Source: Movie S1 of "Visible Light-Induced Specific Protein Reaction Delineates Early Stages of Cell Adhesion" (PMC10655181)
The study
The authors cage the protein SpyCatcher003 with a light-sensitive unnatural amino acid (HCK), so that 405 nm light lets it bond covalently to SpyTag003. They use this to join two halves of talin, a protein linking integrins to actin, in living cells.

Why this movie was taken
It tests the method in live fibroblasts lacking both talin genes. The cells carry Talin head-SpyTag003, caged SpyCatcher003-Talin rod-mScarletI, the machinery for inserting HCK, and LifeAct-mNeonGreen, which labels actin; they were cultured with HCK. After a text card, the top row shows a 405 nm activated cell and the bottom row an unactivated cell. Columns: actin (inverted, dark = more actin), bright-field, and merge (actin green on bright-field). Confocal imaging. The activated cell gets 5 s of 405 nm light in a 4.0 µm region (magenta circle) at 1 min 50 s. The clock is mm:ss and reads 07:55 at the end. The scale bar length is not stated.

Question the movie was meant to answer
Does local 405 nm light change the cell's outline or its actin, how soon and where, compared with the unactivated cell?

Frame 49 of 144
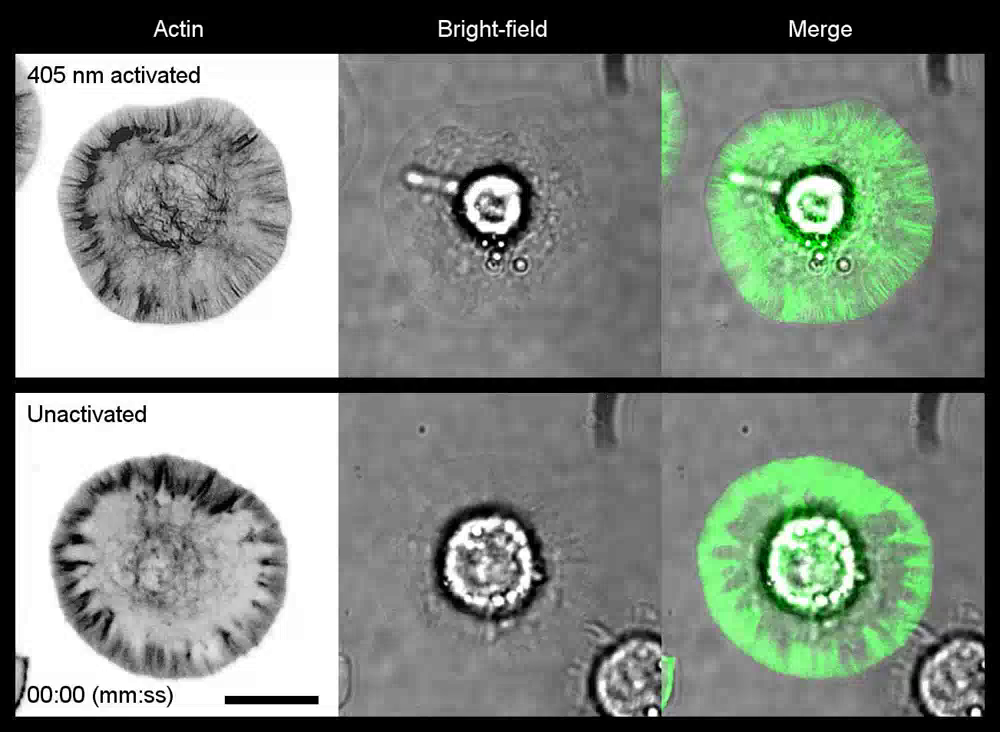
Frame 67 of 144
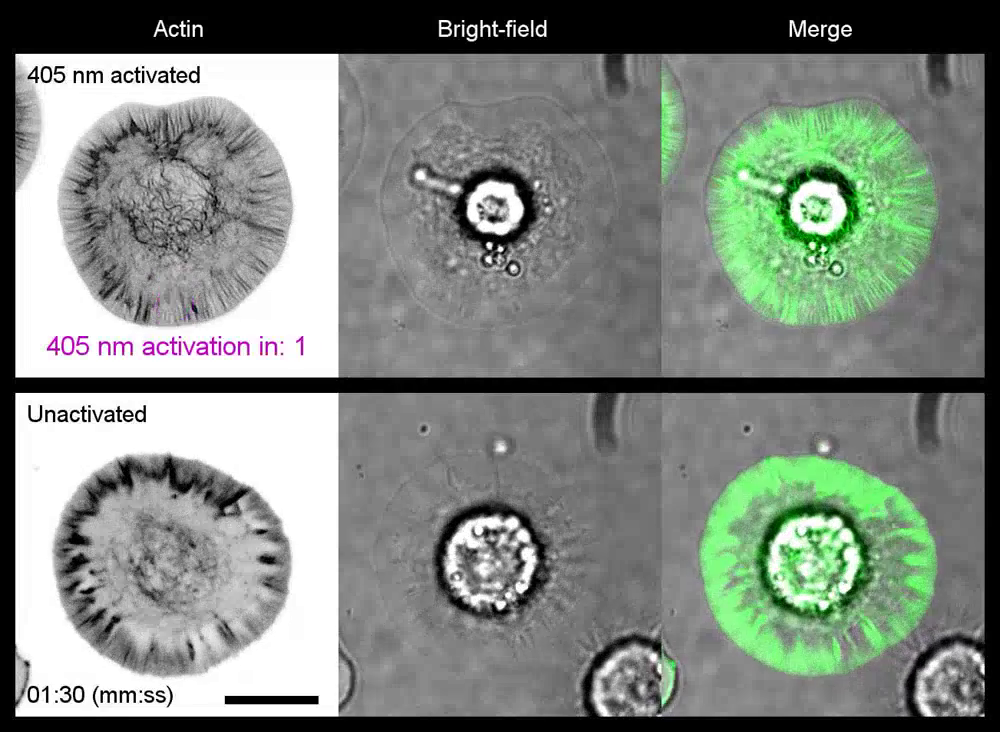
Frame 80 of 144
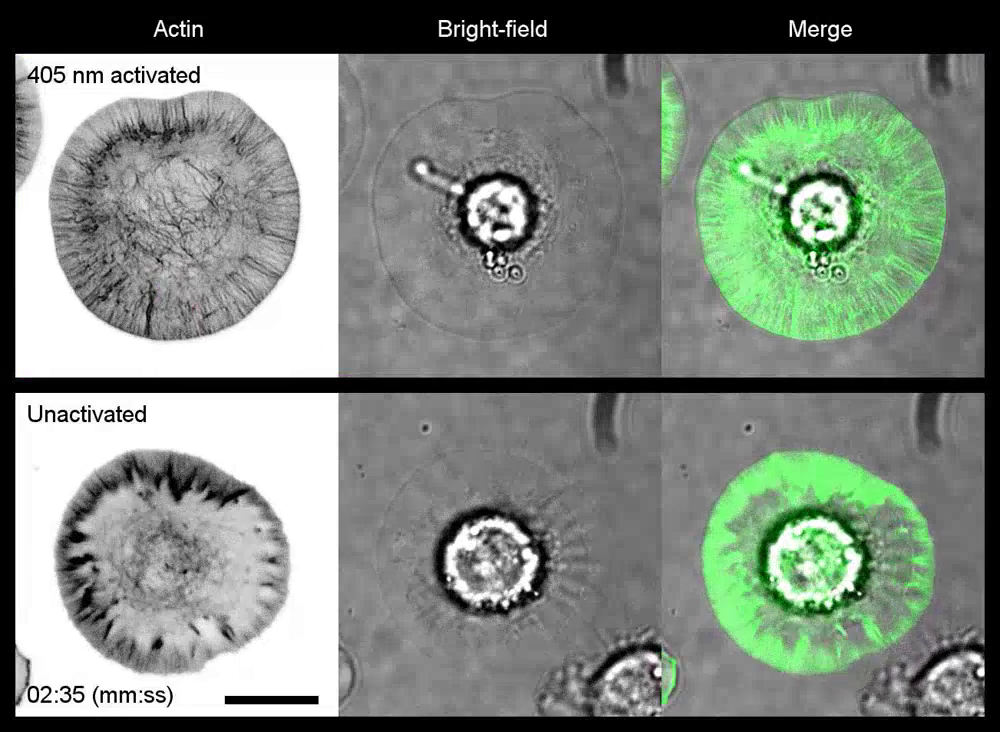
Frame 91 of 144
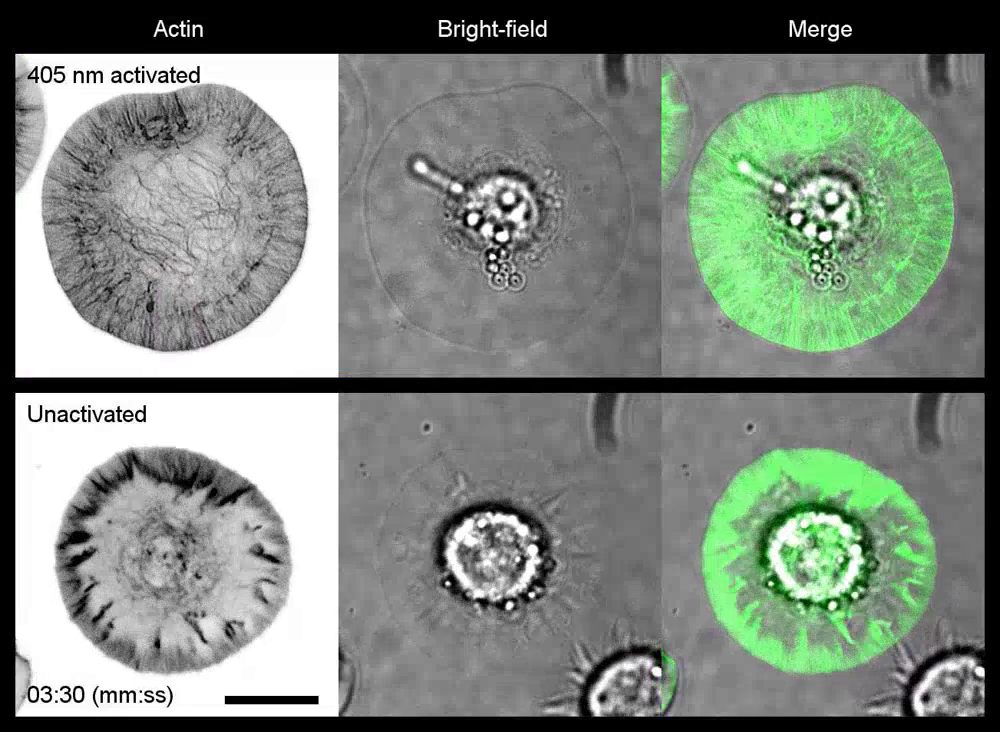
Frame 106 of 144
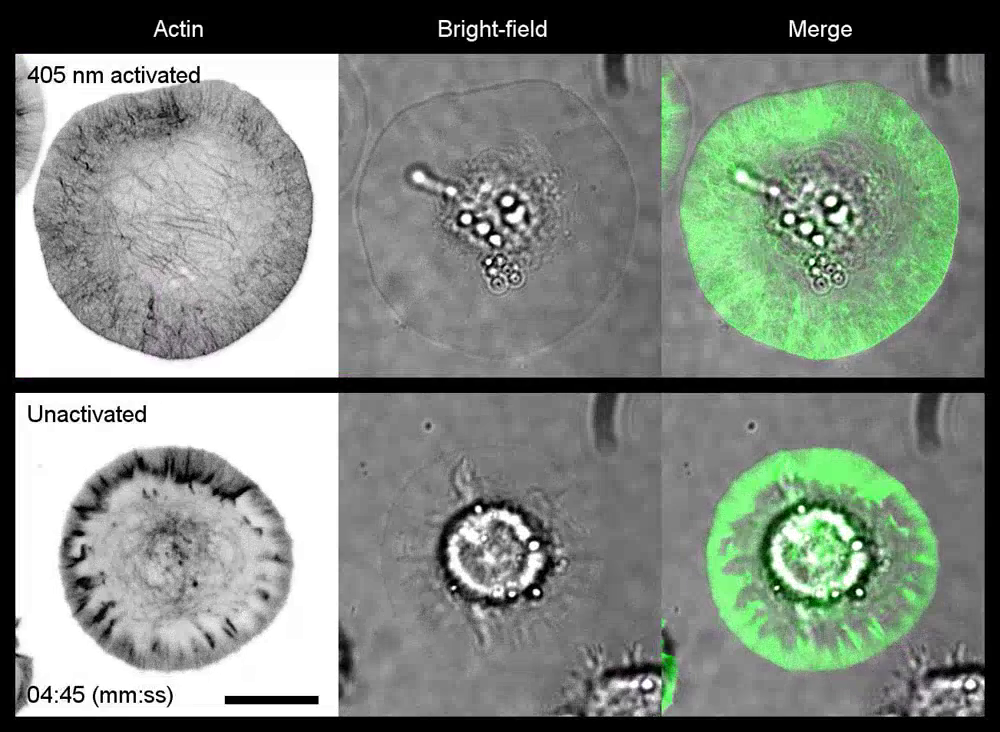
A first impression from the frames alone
Spreading starts on the lit side and sweeps to the far rim in tens of seconds. Seen: the outline is nearly static through 01:45. After the 01:50 pulse the lower half of the rim is moving by about 02:00, and the opposite rim joins about 15-20 s later. The first moving arc is already wider than the spot. Inference: a spreading cue crosses the cell. It could be diffusing freed talin rod, joined talin, an integrin-triggered signal, or a mechanical change in tension. Free diffusion and an active wave predict different delay-versus-distance curves, so the order of onset around the rim is informative.

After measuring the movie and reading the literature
Spreading starts at lit spot, crosses the cell
In the one activated cell filmed, a brief light flash that rejoins the two halves of talin makes the cell edge push out first near the flash and roughly 12-20 seconds later on the far side, as the paper's own movie legend already says in words.

Fibroblasts without talin sit as static discs because their actin slides backwards without gripping the substrate. In this movie, light frees caged talin in a 4 µm spot at the lower rim of one cell. The first reader saw the lower rim move first and the far rim join 15-20 s later, and suspected a cue crossing the cell.

What cannot be tested comes first. There is 1 activated cell, 1 spot and no second movie, and the talin channel is not shown. Whether the order follows the spot when it is moved, and what carries the cue, are untested here.

The observation itself holds in this cell. Sectors within 45 degrees of the spot start within one frame; far sectors start 12-21 s after the pulse. Onset rises with distance (Spearman 0.84), and of 24 rotated spot positions the true one ranks first, though a 15-degree rotation does nearly as well. The first arc is wider than the spot. Against a simple distance rule, the right rim lags the left by 7-14 s at 60-90 degrees, and two sectors 18-19 µm away start early. The unactivated cell has no synchronous start.

An unlit neighbour 22-27 µm from the spot was my main check on stray light. Traced properly, it moves 1 px in 50 s against 5-7 px in 40 s for the far rim, but reaches 0.5 µm by 110 s and about 1 µm by the end. This weakens stray light without excluding it, since the neighbour may not carry caged talin.

Diffusing talin is the best explanation, at about 70%. Delay scaling with distance squared fits slightly better than constant speed (3.50 against 3.74 s rms), but an explicit disc model fits slightly worse (about 4.2 s) and leaves the diffusion coefficient loosely set at about 7-12 µm2/s. All these gaps are below the 5 s sampling. The reader's hope that the delay curve would separate diffusion from a wave is not met by this movie.

The paper already reports it. The Movie S1 legend describes initial local extension, then global spreading as reconstituted talin diffuses throughout the cell. Figure 2 plots only the lit edge, and Figures 3, S4 and S5 use wide-field light and fixed cells. What is left is a set of numbers from one cell, including a later switch to slow extension at the far rim, probably the published response starting late. Imaging the talin fluorophore at faster frame rates with the spot moved would settle the carrier.

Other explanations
1. Active or integrin-triggered signal travelling across the cell. For: a constant-speed front of about 1.1 µm/s fits almost as well (3.74 versus 3.50 s rms); FAK phosphorylation in fixed cells is half-maximal in under 1 min after wide-field light. Against: not needed to explain the delay. Not tested. About 13%.
2. Graded stray 405 nm light, with distant regions freed at a lower dose and so later. For: the first arc is wider than the spot; far sectors are slower; the unlit neighbour does creep outward, 0.5 µm by 110 s. Against: the neighbour, at or slightly beyond far-rim distance, moves only 1 px in 50 s while the far rim moved 5-7 px in 40 s. But whether the neighbour carried caged talin is unknown, so this does not exclude it. About 12%.
3. Membrane tension or mechanical coupling. For: three sectors retract 1-2 px before extending. Against: retraction opposes, not starts, protrusion; tension would be expected to act within a frame (general knowledge). About 4%.
4. Drift, focus or overlay artefact. Against: debris, four thresholds and the unactivated cell. About 1%.

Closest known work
PMC10655181 (source, opened): same movie, same order, same explanation. Left over: only the numbers for delay and speed around the rim, in one cell.
PMC8149821 (opened, passages): states that talin reaches adhesions directly from the cytosol; no local activation or spreading front in the passages read.
PMC8131925 and PMC11928058 (abstract openings only): light-driven talin recruitment to the membrane and integrin activation or Rap1; no spreading front in what was read.
PMC8042924 (abstract opening only): photoactivated Rac1 ruffles.
PMC2535565 (abstract opening only): new adhesions switch actin flow from fast to slow.
PMC10370186 (source preprint): not in the open collection.

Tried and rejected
Deciding diffusion from a constant-speed front: distance squared 3.50 s, straight line 3.74 or 4.15 s, disc model about 4.2 s rms, so 5 s sampling of one cell cannot decide. My first report said the neighbour moved about 0.1 px in 50 s; a proper trace gives 1 px, and that claim is withdrawn. The neighbour's pre-pulse SD in a check is not usable, because the magenta border in frame 71 breaks the trace there. Kymographs at four angles were not measured for actin flow. Left and top rim after about frame 90 discarded because the mask clips it.

